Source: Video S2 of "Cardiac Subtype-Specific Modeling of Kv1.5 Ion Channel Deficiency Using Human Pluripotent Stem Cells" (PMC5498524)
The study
The authors turn human induced pluripotent stem cells (hiPSCs) into ventricular-like or atrial-like cardiomyocytes, and compare wild-type cells with an isogenic CRISPR knockout of KCNA5, the gene for the potassium channel Kv1.5.

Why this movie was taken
It shows the wild-type control; a companion movie shows atrial-like knockout cells. The cells are wild-type F1 hiPSCs differentiated to cardiomyocytes, with retinoic acid (0.5 µM in the protocol, 72 to 120 h of differentiation) added to steer them to an atrial-like fate, then dissociated and replated. Single panel, transmitted light with a phase-contrast look; no fluorescent marker is described, and the pink-purple colour is not a reporter. The exact culture age, frame interval and playback speed are not stated. The printed scale bar reads only "100 pixel", with no conversion to micrometres. No label in the frames gives the genotype; it comes from the caption.

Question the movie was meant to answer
What spontaneous activity, if any, does this culture show, and what are its rate, regularity and spatial extent?

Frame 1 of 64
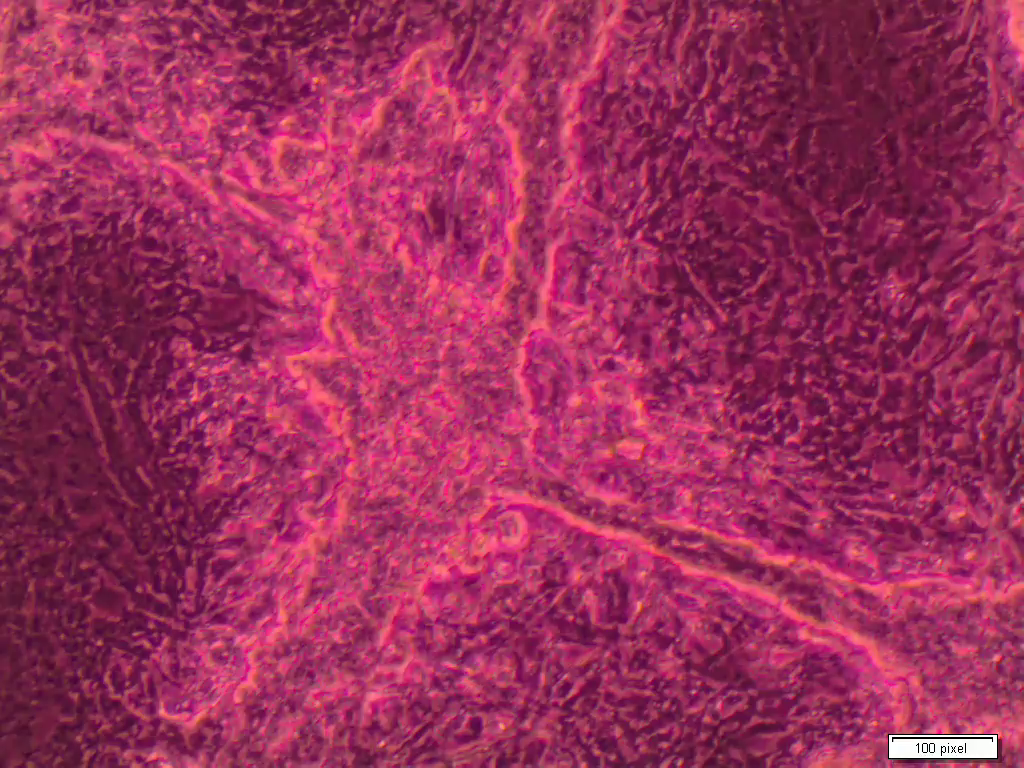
The wild-type cells have organised into a confluent, multilayered tissue: a thick central mass, with an upper lobe and a broad lower arm, sends out cords edged by strong phase halos, and two of these cords lead to further thick tissue at the borders of the field. Thinner sheets of crowded, often elongated cells fill the spaces between. The thick tissue is probably cardiomyocyte-rich and compacted after replating, with the sheets perhaps containing more stromal-like cells, but phase contrast alone cannot identify either.

From other work, hiPSC-cardiomyocytes beat without a stimulus because they are immature: little inward-rectifier current (IK1) holds them at rest (PMC5618522), so funny current and probably calcium release from the sarcoplasmic reticulum can drift the membrane to threshold. Each action potential admits calcium through L-type channels, triggers further release and shortens the sarcomeres, while gap junctions pass the excitation on. Retinoic acid during differentiation raises atrial genes, including KCNA5 (PMC6294072). Its channel, Kv1.5, carries the ultra-rapid potassium current IKur, which speeds early repolarisation and holds down the plateau; its effect on total action potential duration varies, since blocking it in healthy human atrium even shortens late repolarisation (PMC3940943). This intact control gives the baseline against which the knockout's beating can be judged.

A single frame cannot tell whether the tissue is relaxed, contracting or quiescent. If it beats, the cords and thick tissue should tug and recoil, and the extent of that motion will show how far the contraction reaches mechanically.

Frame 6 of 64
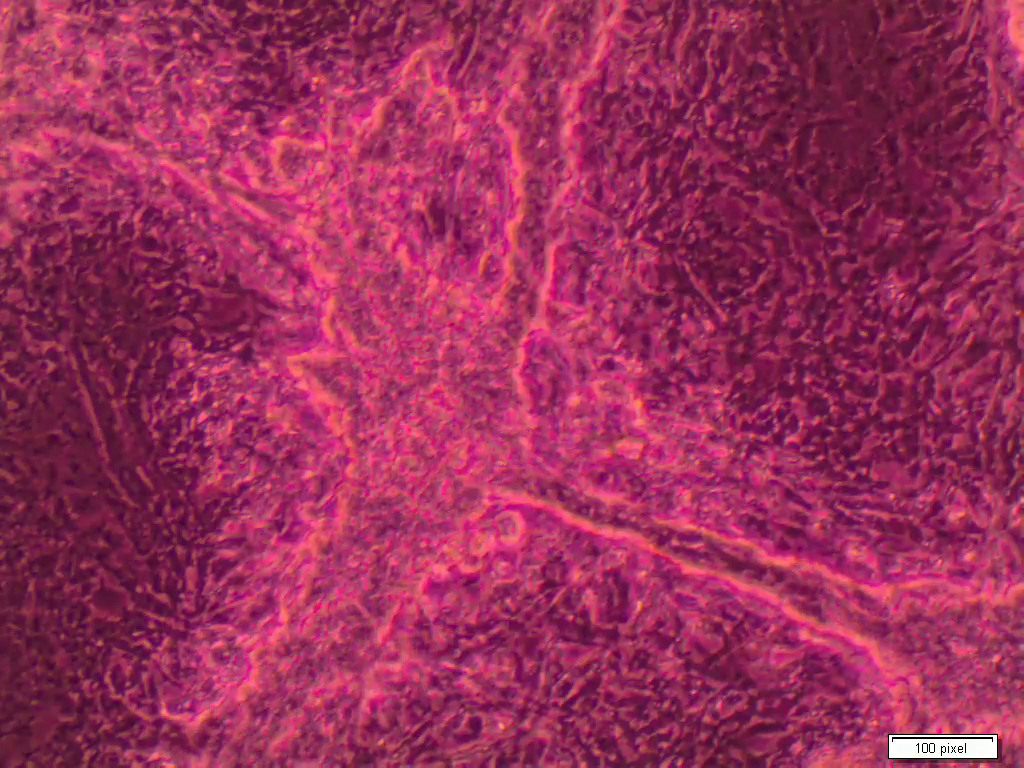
The tissue rests in diastole through frame 5 and then begins its first twitch at frame 6. The lower arm of the central mass leads: its two edges draw toward each other and it creeps toward the mass. The waist below the upper cord's base and the rounded profile beside the lower-right cord follow by about half as much, and the thick tissue at the far ends of the left and lower-right cords has just started to move. The upper lobe, the notched left margin and the upper cord have not moved yet, and the flanking sheets are still. Because neighbouring regions move in different directions while the sheets hold, this is active shortening and neither drift nor a change of focus.

Underneath, an action potential has probably opened L-type channels in the lower arm's cardiomyocytes, and calcium is starting to engage crossbridges there while the upper lobe still waits or has not yet built tension. The order suggests that activation reaches the lower arm first, but looser anchorage there could also let it move sooner, and one beat cannot decide. With no known frame interval, the preceding rest cannot be turned into a rate.

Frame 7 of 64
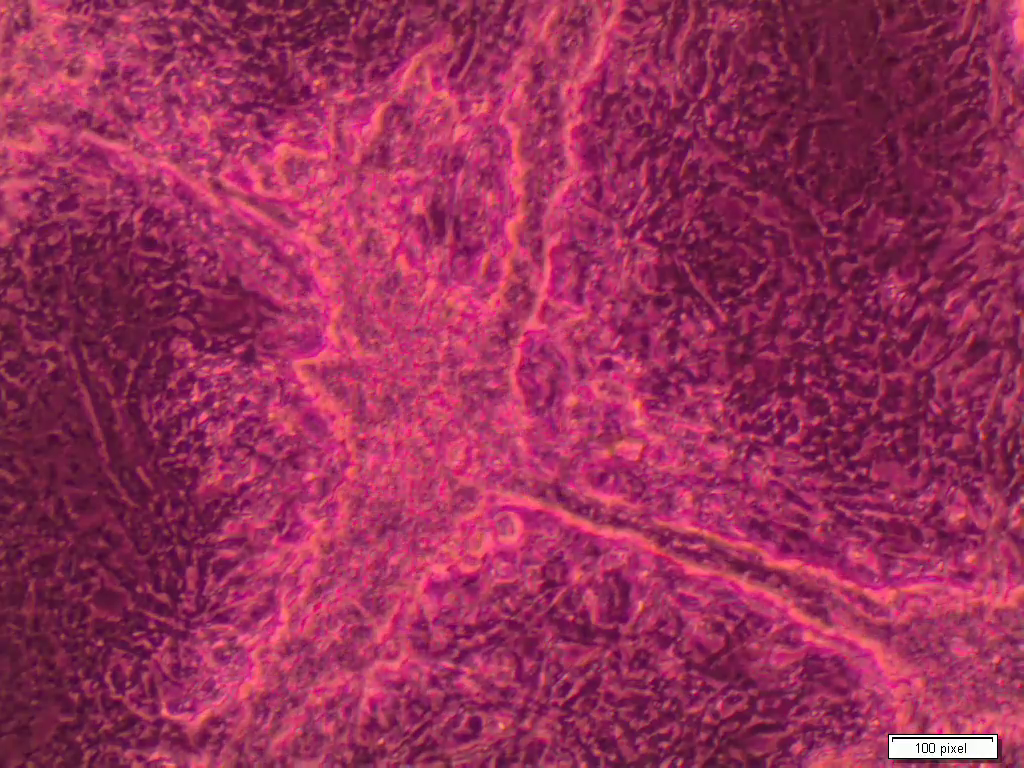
The first twitch now grows and engages nearly all the thick tissue. The notched left edge and the waist below the upper cord's base draw together and narrow the mass there by about 7 percent. The upper lobe, which had not yet moved one frame earlier, is pulled down toward the centre as far as any region. The lower arm adds much less, because it had already covered about half of its present displacement. Away from the mass, the lower-right cord slides outward toward the thick tissue at its far end, and the tissue at the end of the left cord shifts outward too. Those movements point away from the mass, so shortening is under way in at least three places. The upper cord moves only a little and the sheets stay almost still.

Calcium released from the sarcoplasmic reticulum has probably let myosin shorten many coupled cells nearly together, with the upper lobe joining last. Where excitation started still cannot be read, because passive neighbours are dragged and the field has edges. The earlier stillness fits diastole better than quiescence. Whether the beat repeats is still open, so there is no rate, and nothing here tests Kv1.5.

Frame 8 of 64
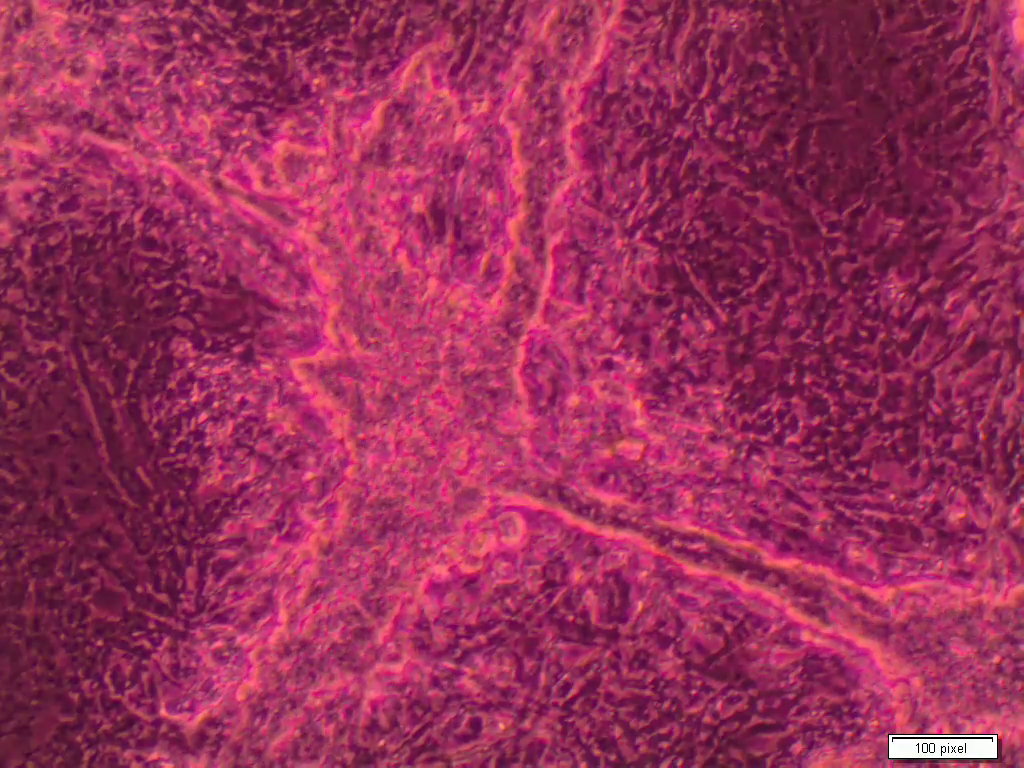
The tissue is already relaxing, and the regions let go at different rates. The waist below the upper cord's base has recovered nearly three quarters of its displacement and the rounded profile beside the lower-right cord slightly more, whereas the left margin above the notch, the upper lobe and the lower-right cord still hold about two thirds of theirs. The lower arm, which moved first, is roughly halfway back. The middle of the upper cord is still being drawn along slightly, while the sheets stay nearly still. This reversal supports a twitch rather than drift or slow remodelling.

Underneath, calcium is probably being returned to the sarcoplasmic reticulum by SERCA and exported by the sodium-calcium exchanger; as it leaves troponin, crossbridges detach, and titin, matrix and stretched neighbours pull the tissue back. Cells that were activated later, or that work against a heavier load, would be expected to relax later, which fits the lagging upper lobe. Repolarising currents, potentially including IKur, would help end calcium entry, but this recoil does not isolate Kv1.5's contribution. One twitch establishes neither rate nor regularity.

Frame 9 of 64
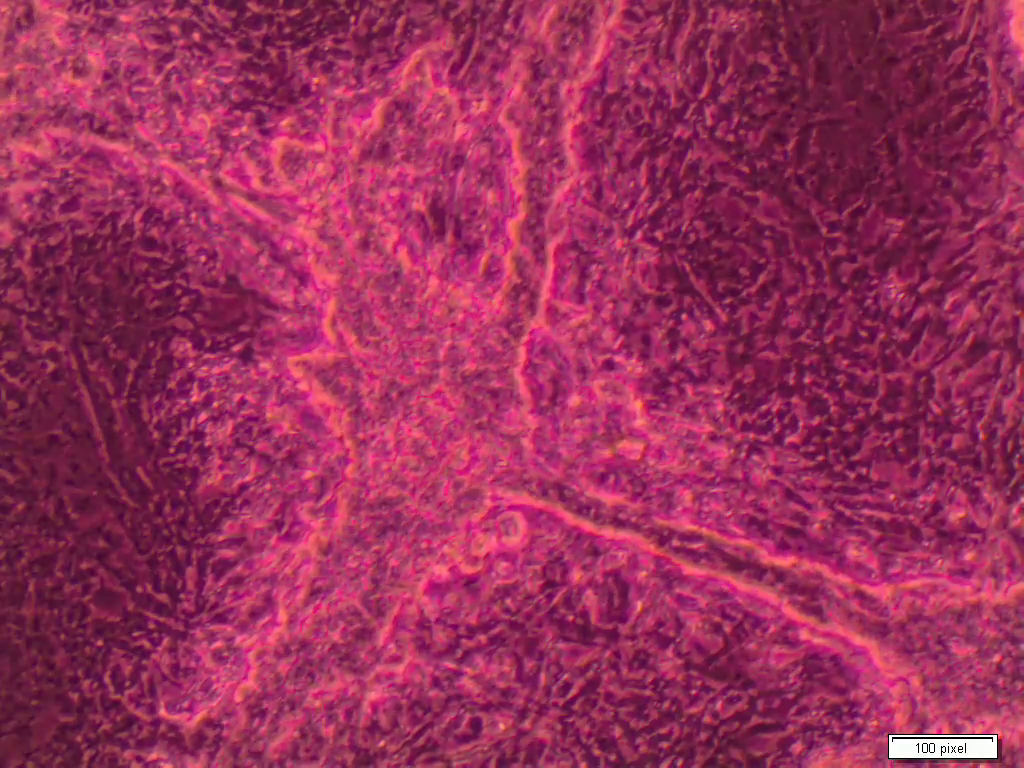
The tissue makes most of its remaining recoil in this step. The upper lobe and the left margin above the notch, which had lagged, now move back by a large amount, as does the lower-right cord, while the waist was nearly home already and adds only its last part. Roughly a sixth of the peak displacement remains across the thick tissue, most of it in the late-relaxing upper lobe, left margin and outer cord. The halo along the left waist becomes crisper, consistent with the tissue thinning back toward its resting shape, and the sheets hold still.

The twitch therefore ends in a spatial order: the waist relaxes early, and the upper lobe and outer tissue relax about one frame later. Late-activated cells, slower calcium clearance or viscoelastic drag from matrix and non-contracting neighbours could each cause that lag. The cardiomyocytes are probably re-entering diastole, so the next inward movement will give the first beat-to-beat interval, in frames only.

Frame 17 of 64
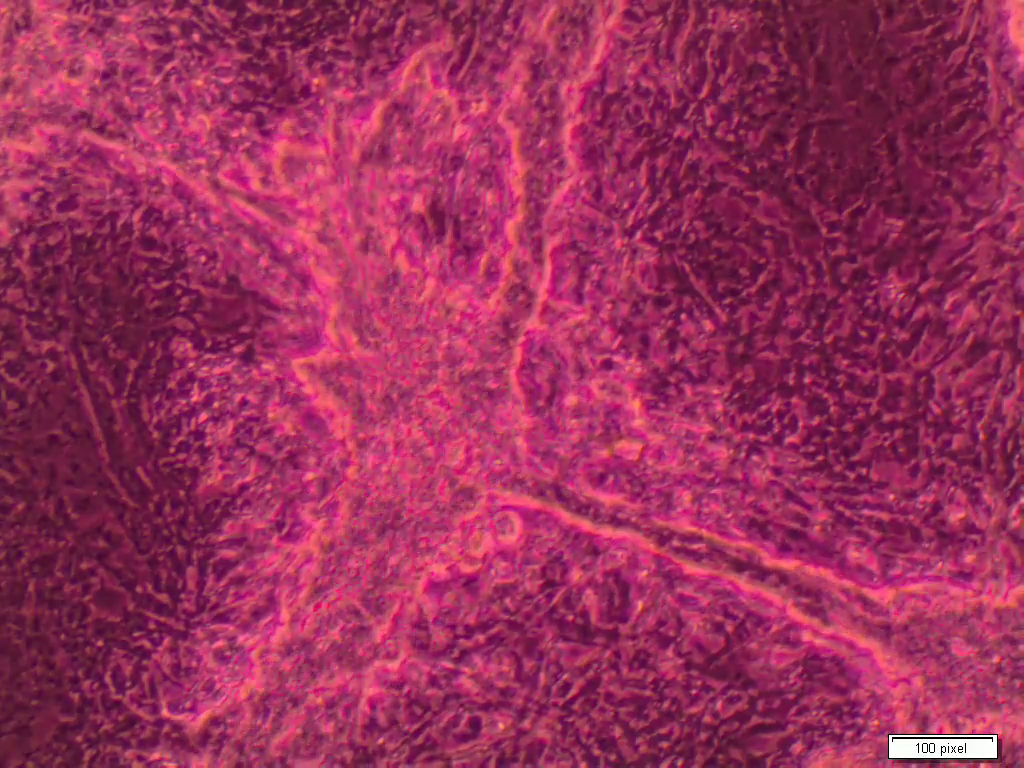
The thick tissue has fired a second twitch, so the culture is beating repeatedly. After the last of its recoil it rested, essentially fixed from frame 11 through frame 16. Within the next step the lower arm and the waist below the upper cord's base reached close to the displacement they showed at frame 7, while the upper lobe has covered only a little over half of it. The lower-right cord and the tissue at the far end of the left cord again slide outward, so the same separate territories respond. The distant sheets stay almost still.

The two onsets, at frames 6 and 17, are about 11 frames apart. One interval cannot show regularity, and without frame timing it gives no beats per minute. During the long rest, funny current and spontaneous calcium release probably carried pacemaking cells back to threshold, and gap junctions then recruited their neighbours. The upper lobe trails the lower arm again, as it did in the first beat, so the mechanical order looks repeatable, but the electrical origin is unresolved.

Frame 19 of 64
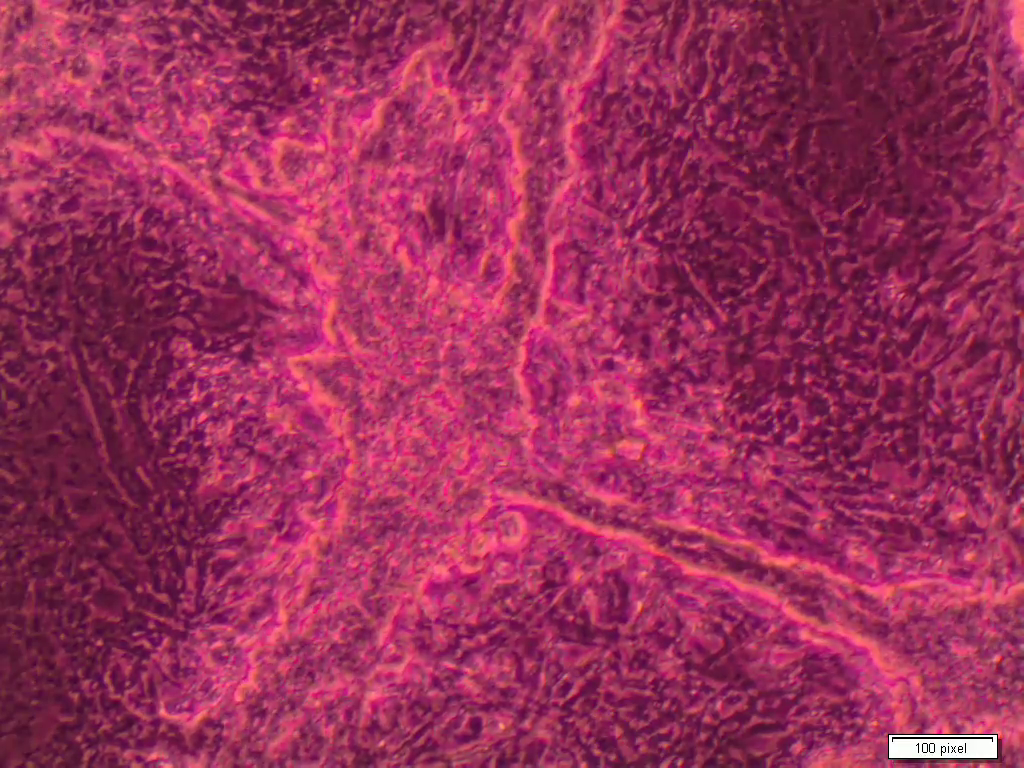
The second twitch peaked at frame 18 and has largely relaxed by frame 19. At frame 18 the tissue did not simply hold: the upper lobe almost doubled its displacement and the waist gained a little more, while the inner side of the lower arm had already begun to ease. By frame 19 the waist and the rounded profile beside the lower-right cord are almost home, but the upper lobe, the left margin and the lower-right cord keep a fifth to nearly a third of their peak displacement. The left margin's halo sharpens as the tissue recoils, and the distant sheets stay nearly still.

The tissue stayed clearly shortened for a little over two frames, as in the first twitch, once each beat is read as a curve and not as a count of shortened frames. It therefore gives no sign of a longer action potential or a change in IKur. The lower arm leading and the upper lobe lagging, in both rise and recoil, fits activation reaching the upper lobe later, or a stiffer load there. Calcium is probably leaving troponin again as SERCA refills the stores, letting stretched matrix and neighbours restore the tissue.

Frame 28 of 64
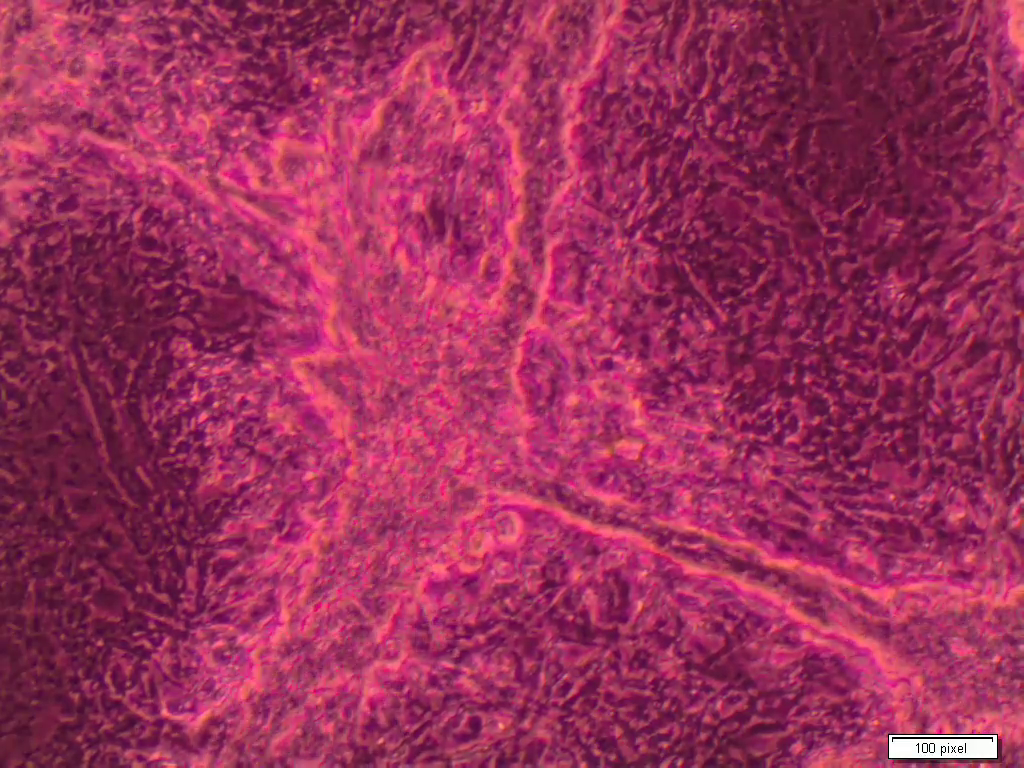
The tissue has fired a third twitch after a complete rest. It finished its recoil by about frame 21 and held still through frame 26. At frame 27 the lower arm alone made a faint inward shift. By frame 28 it is close to full shortening, and the waist below the upper cord's base, the lower-right cord and the tissue at the end of the left cord have followed, but the upper lobe has covered only about a quarter of its usual excursion. Texture over the upper lobe blurs at the same time, so compression may soften the exact size of that lag. The flanking sheets stay nearly still.

Contractions first became visible at frames 6, 17 and 27, the last one faintly, which gives intervals of 11 and 10 frames. They differ by no more than the sampling error, so the rhythm looks regular so far, with no extra beat between. That steadiness favours one dominant pacemaking region probably reaching threshold by a similar diastolic drift each cycle and capturing its coupled neighbours. The lower arm has now moved first in both beats whose start was caught, so excitation may enter the visible tissue from that side, although mechanical order need not follow electrical order in hiPSC-cardiomyocyte sheets (PMC7511828).

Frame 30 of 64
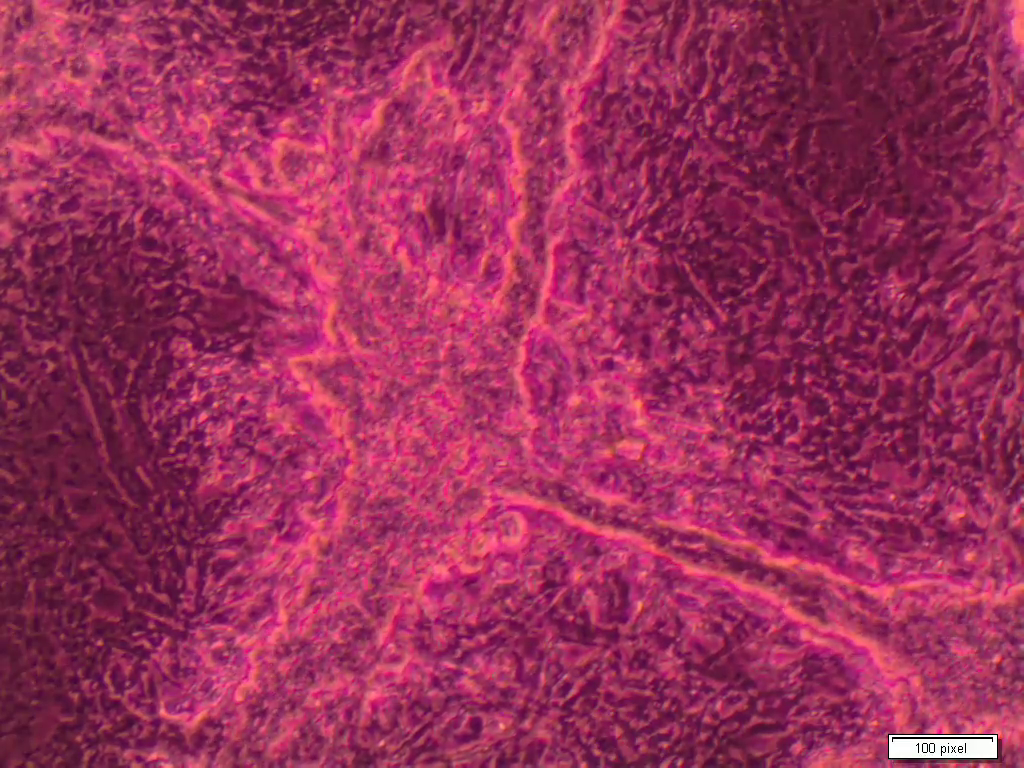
The third twitch shows the regional delay directly as the tissue relaxes. At frame 29 the upper lobe was still shortening, more than tripling its displacement, while the waist and lower arm had already begun to recoil. By frame 30 the waist and the rounded profile beside the lower-right cord are almost back at rest, but the upper lobe, the lower-right cord and the left margin retain a third or more of their movement. The lower-left margin regains a crisp halo as it settles, and the flanking sheets remain nearly still.

The tissue is therefore not simply holding a peak: one part lengthens while another still shortens, so the early-relaxing waist and lower arm may be partly stretched by the late-contracting lobe. Later excitation of the lobe, a longer delay between excitation and tension, or a heavier load could produce this. The beat lasts about as long as the first two and shows no progressive prolongation. SERCA and sodium-calcium exchange are probably clearing calcium as crossbridges detach, but motion alone cannot time repolarisation or isolate Kv1.5's contribution.

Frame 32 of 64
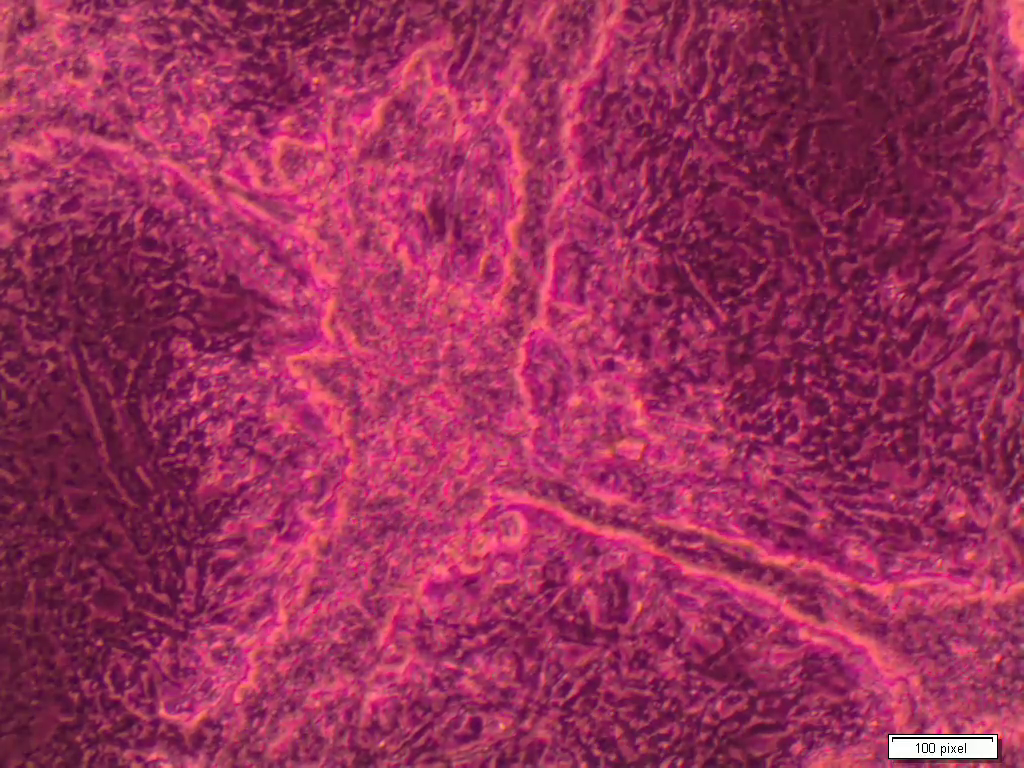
The tissue completes its relaxation and settles into rest after the third twitch. The left margin above the notch, the upper lobe and the lower-right cord lose most of their remaining displacement as frame 31 arrives and the last of it by frame 32. The waist and the rounded profile had already returned, and the flanking sheets show no clear displacement. Each step is smaller than the one before, so the recoil dies away smoothly, without a pause and without a separate second movement.

A smooth decay like this is what residual calcium clearance, crossbridge detachment and viscoelastic drag would all give, and motion alone cannot separate them. The regions that contracted late are again the last to settle. The cardiomyocytes have probably returned to diastole. If the spacing of about 11 frames holds, the next twitch should begin near frame 38 or 39, which will test the apparent regularity.

